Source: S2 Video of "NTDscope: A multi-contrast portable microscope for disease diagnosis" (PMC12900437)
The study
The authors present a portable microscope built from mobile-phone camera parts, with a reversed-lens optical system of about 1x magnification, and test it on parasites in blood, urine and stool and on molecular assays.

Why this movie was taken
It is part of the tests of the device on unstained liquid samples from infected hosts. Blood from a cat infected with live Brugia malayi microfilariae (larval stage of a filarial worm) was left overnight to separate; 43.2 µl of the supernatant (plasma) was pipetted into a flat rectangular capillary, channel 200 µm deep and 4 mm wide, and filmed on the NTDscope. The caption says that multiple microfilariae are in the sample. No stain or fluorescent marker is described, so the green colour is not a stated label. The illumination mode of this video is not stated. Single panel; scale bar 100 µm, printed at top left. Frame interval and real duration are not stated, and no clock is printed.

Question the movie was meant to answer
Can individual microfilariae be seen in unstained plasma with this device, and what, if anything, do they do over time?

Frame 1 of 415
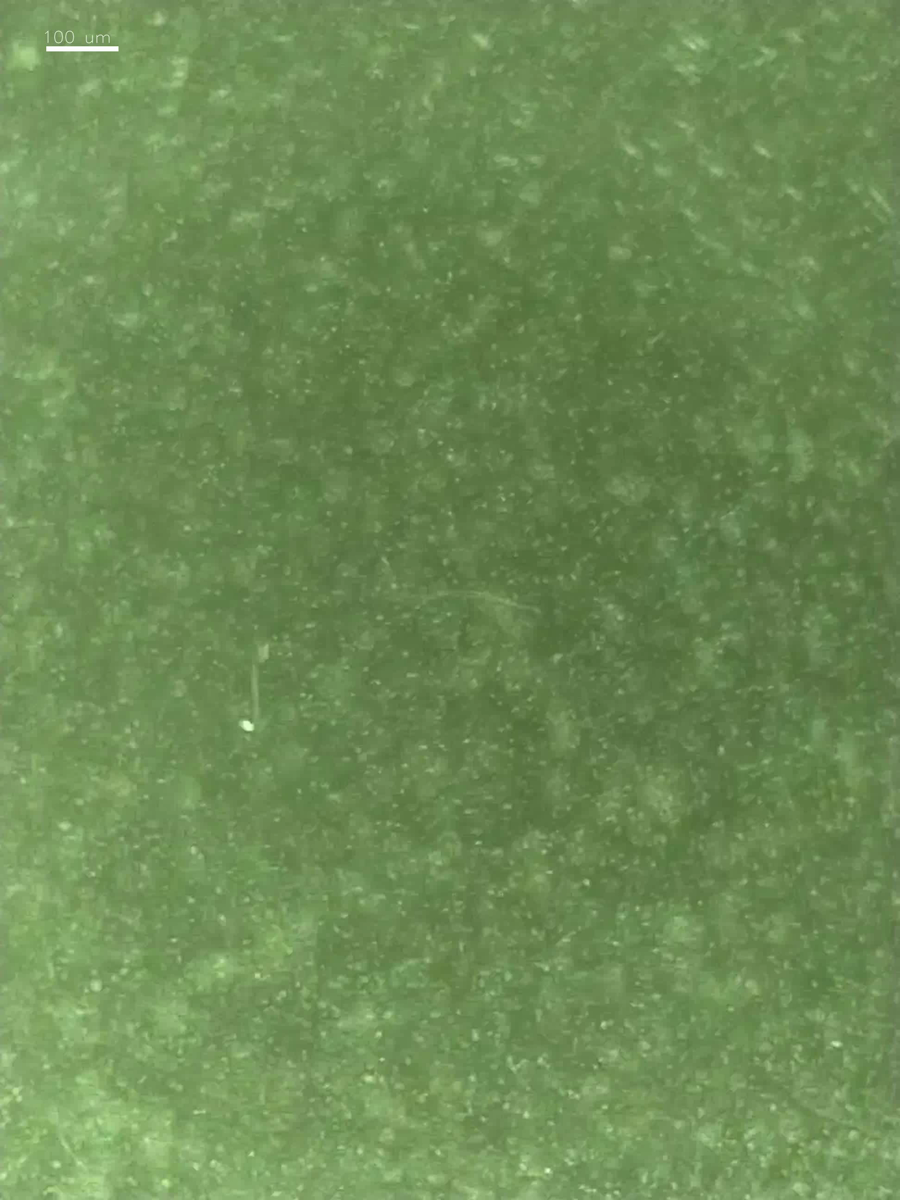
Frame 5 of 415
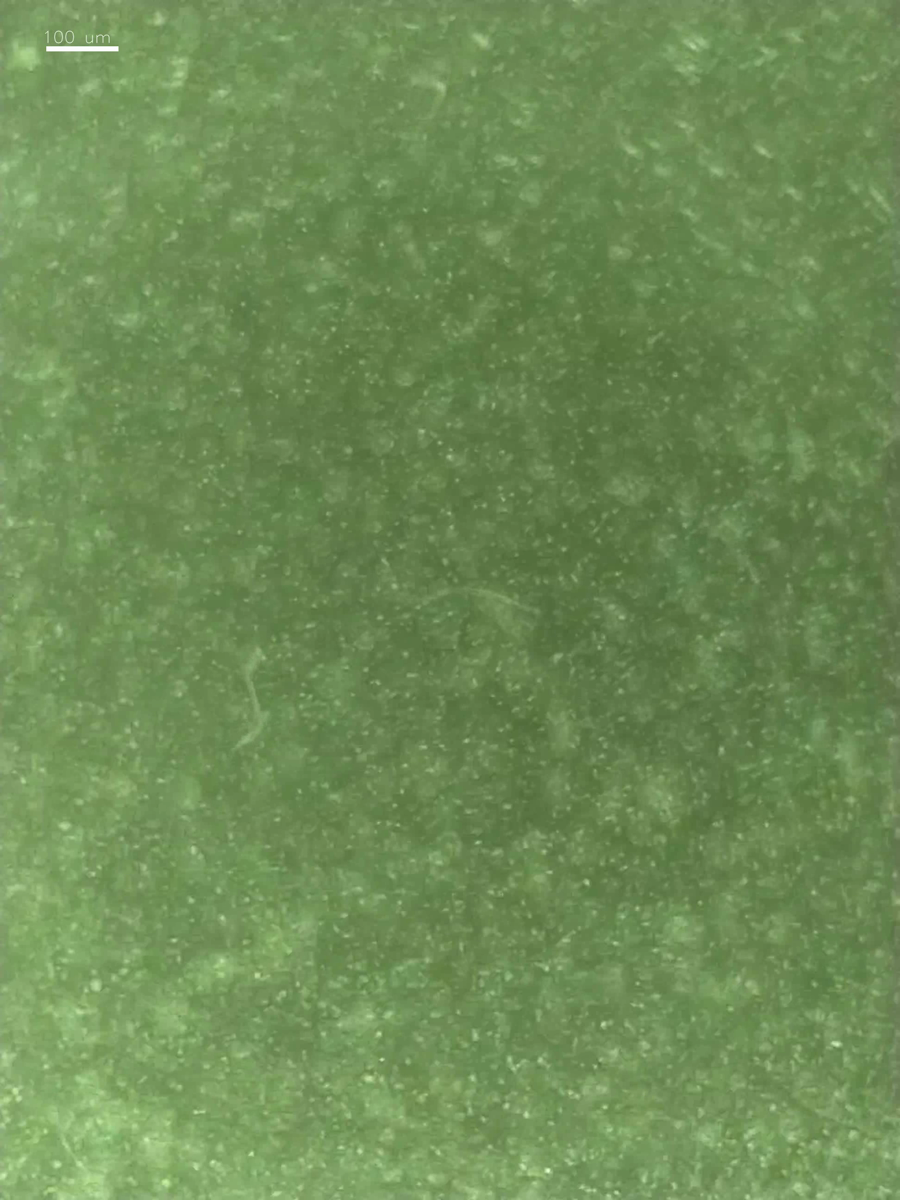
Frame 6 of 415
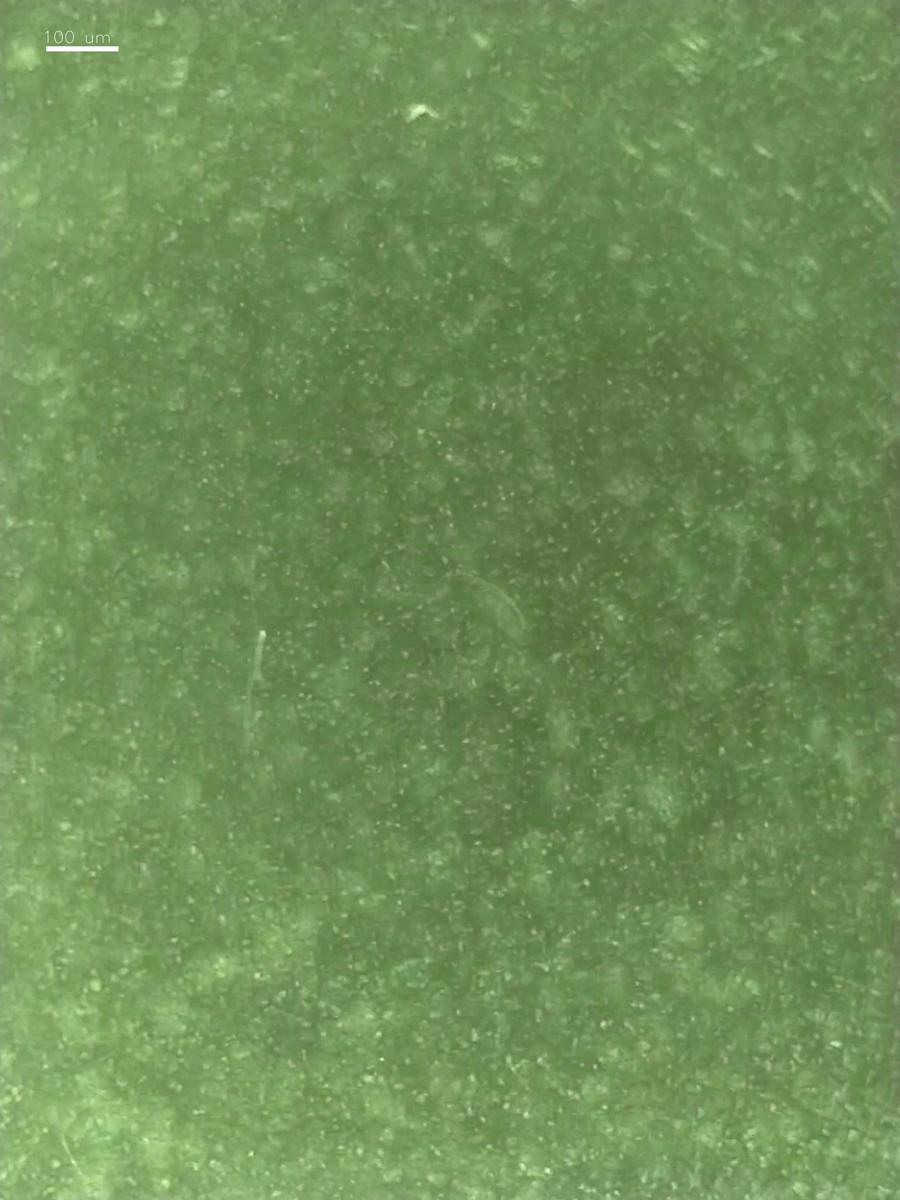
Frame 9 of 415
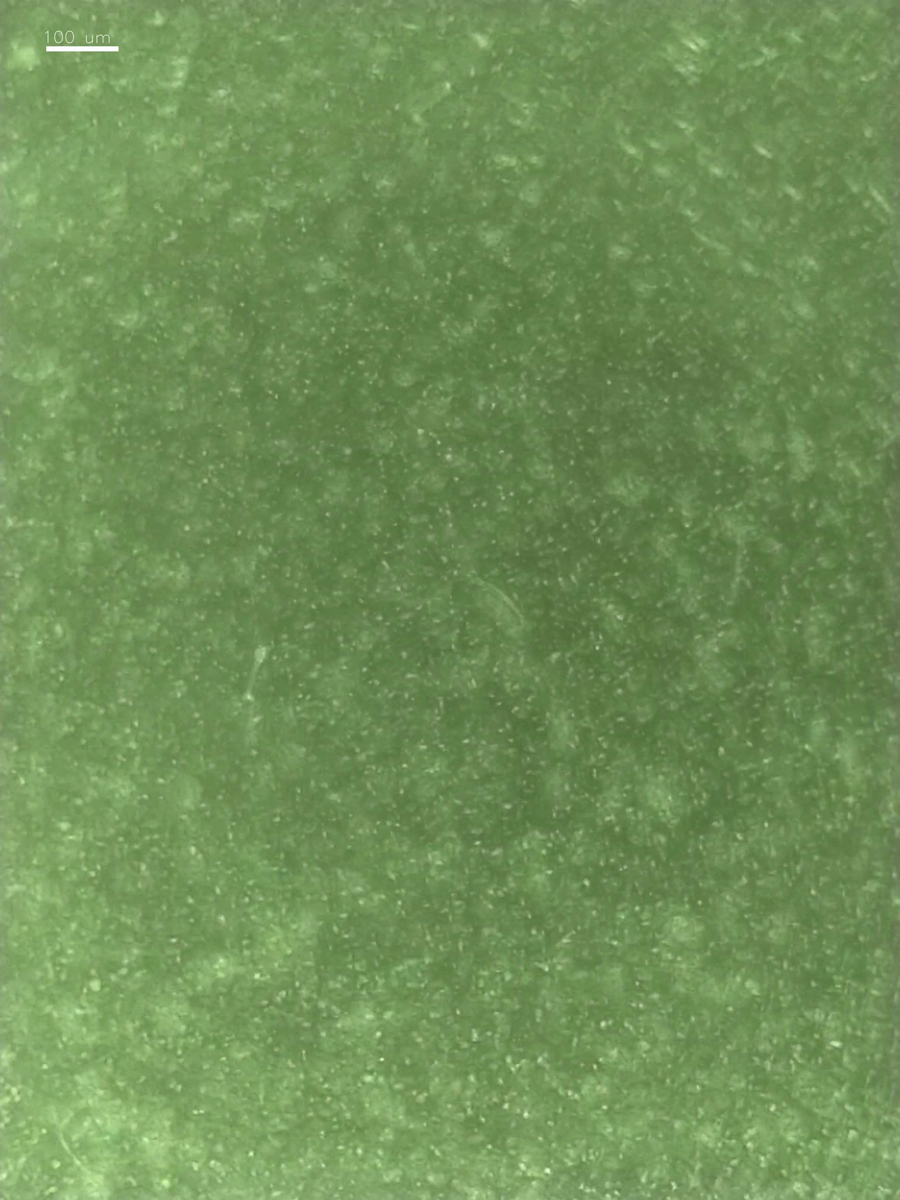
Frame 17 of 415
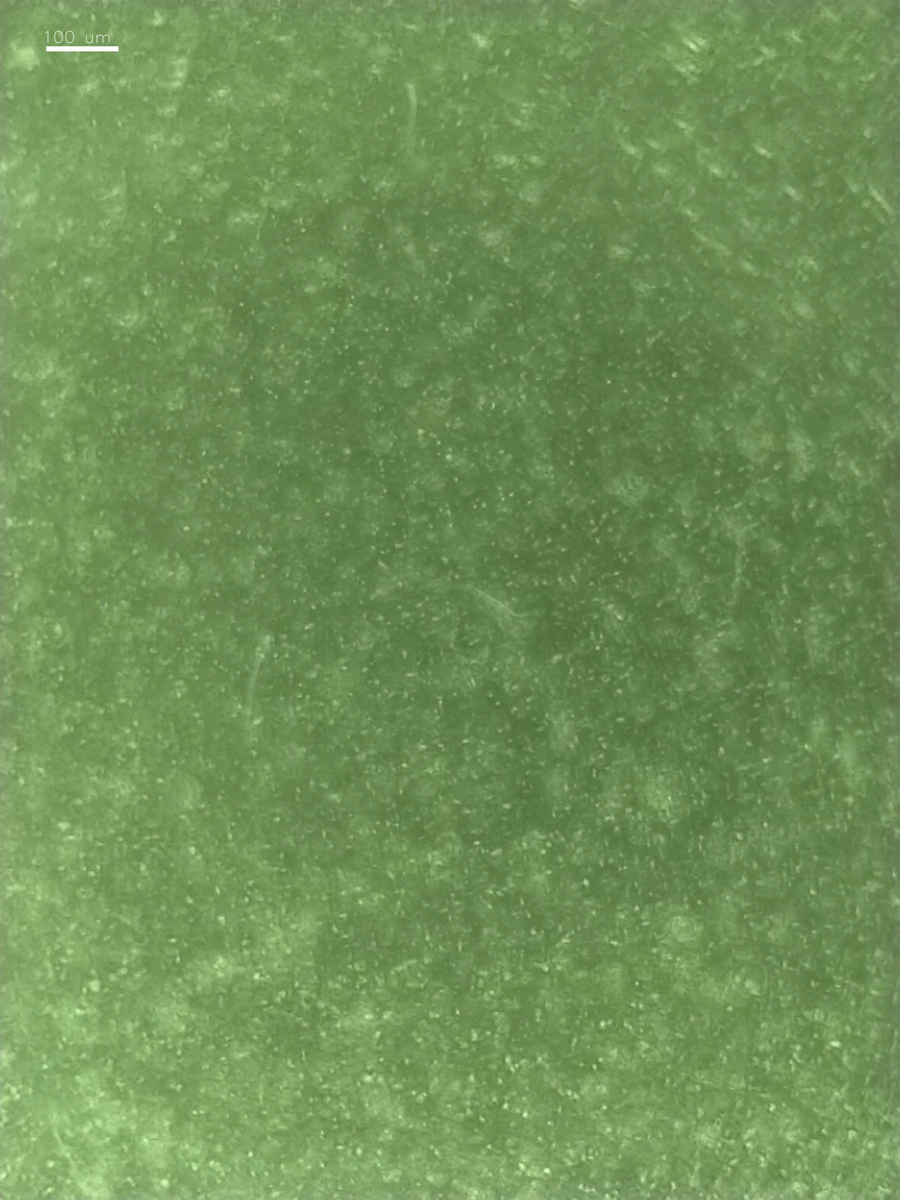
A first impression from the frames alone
One end of the first larva keeps returning to the same small area while the other end sweeps: possible tethering. Seen: in most extended postures (about frames 69-71, 154-159, 181-190, 213-225, 249-273, 320-345, 379-391, 415) one end lies in roughly the same area, within several tens of µm. The opposite end swings across a clearly wider area, and late kinks (frames 397-403) form at that free end. A faint hazy patch often lies at the returning end late in the film. The slanting posture around frames 103-121 is a partial exception. Inference: the worm may be held near one end by its sheath, by the glass or by a fibrin strand. That would explain vigorous lashing with little travel, and why this larva shifts less than its neighbours. Known from other work: B. malayi microfilariae are sheathed, and sheath or surface adhesion is plausible. Head and tail cannot be told apart here, and end positions are affected by focus.

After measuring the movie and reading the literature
Larva pivots about its middle, not a tether
A parasitic worm larva that seemed held by one end most likely is not: in nine stretched-out postures the middle of its body stayed far steadier than either end, as expected of a free worm bending in place.

First, what counts against this reading. An automatic tracker finds the 'returning' end steadier than the other (ratio 1.9, CI 1.5-2.7, after relabelling one posture), and by motion centroid this larva shifts least of four. The direct tests, of sheath, glass or fibrin, cannot be run on this film. So the result is about one larva's geometry, not about its adhesion.

The question was whether a Brugia malayi larva is held near one end. A held larva should have one nearly still end, movement growing along the body, and a held point that stays occupied when the body folds.

The impression has a real basis: in eight of nine extended postures the lower-right end falls within 114 by 84 µm. But the rest of the signature is missing. Traced by hand, the ends spread almost equally (94 and 81 µm RMS over nine postures; ratio 0.95 in the seven after frame 147), whereas the middle spreads only 23 µm. The automatic tracker disagrees about the ends but agrees that the middle is steadiest (23 px against 34 to 46), and it finds the same in the one neighbour measured. Holding the end of the same shapes within 10 pixels would give an end ratio of at least 2.8. A looser 20-pixel hold could give the automatic ratio, but should leave the middle no steadier than the end; after frame 147 the middle varies about a third as much (0.36, CI 0.26-0.89; one variant reaches 1.09). A tight tether is therefore very unlikely and a loose one unlikely.

Two details agree. In one of nine postures the end sits about 194 µm from home; its identity is traced by eye through a fold. And in nine of nine folded episodes the detected body lies off the home point, by a median of 31-77 µm, though a blurred tip could be missed. The hazy patch disappears when the body folds, so it is the out-of-focus end itself.

The simplest account is a free larva coiling and extending about its middle with little net travel. Fixed length and a favoured orientation then bring each end back to a broad region. That cause is inferred.

The paper's text passages and Figs 1, 2, 4 and S1 say nothing on it. One-end attachment with side-to-side swinging is already known for this species on endothelial cells (PMC5436873). The other movies cannot test it. Nothing new is left.

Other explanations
1) Tight tether at the lower-right end by sheath, wall or fibrin. For: 8 of 9 postures within 114 x 84 µm; automatic ratio 1.91; least centroid shift of 4. Against: hand ratio 1.15, middle steadier than the end by both methods, 194 µm excursion, 9 of 9 folds off the site; a 10-px hold should give a ratio of at least 2.8. Probability 0.03.
2) Loose or late-forming tether. For: automatic CI 1.52-2.72 overlaps the simulated 20-px hold (1.7-3.8). Against: such a hold should make the middle no steadier than the end (mid/end at least 1.01), measured 0.36 (0.26-0.89) after f147; upper bound 1.09 in one variant. Probability 0.09.
3) Attachment near the middle. For: steadiest point; small centroid shift. Against: traced middle moves left about 40 px; a free body also turns about its centre. Probability 0.06.
4) Focus and foreshortening in the 200 µm channel create part of the end asymmetry; may add to any of these. Remaining 0.02 for other causes.

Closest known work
PMC5436873 (opened, passages) is nearest: B. malayi microfilariae attach to endothelial cells by one or both ends, with side-to-side movement; sheath and complement C3 matter; few bind a bare gelatine-coated flask, while damaged ones are known to bind plastic. Same: the proposed one-end attachment. Differs: cell-free plasma here, and the held end is not shown. PMC11161659 (opened, passages): skeleton tracking of B. malayi mf with head, centroid and tail velocities, omega turns and reversals. Same: ordinary posture changes. Left as new: nothing beyond a negative check on one larva.

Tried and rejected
No duplicate frames; jumps at every 30-60 frames look like compression. Long-term drift-corrected background failed in early and late frames; local median used. Automatic tracking merges specks, cuts blurred ends and labels ends by screen position; kept as a check, and its end asymmetry went against my reading. Larva B looks more held than A: its visible right end stays near x 430, y 600 from about f229 to f385. But it may be where the body leaves focus (faint continuation to about x 460 in f341, f367, f393), and earlier postures differ; not measured and not claimed. Real frame interval not recovered. Not possible here: head/tail identity, passivated glass, exsheathed larvae.

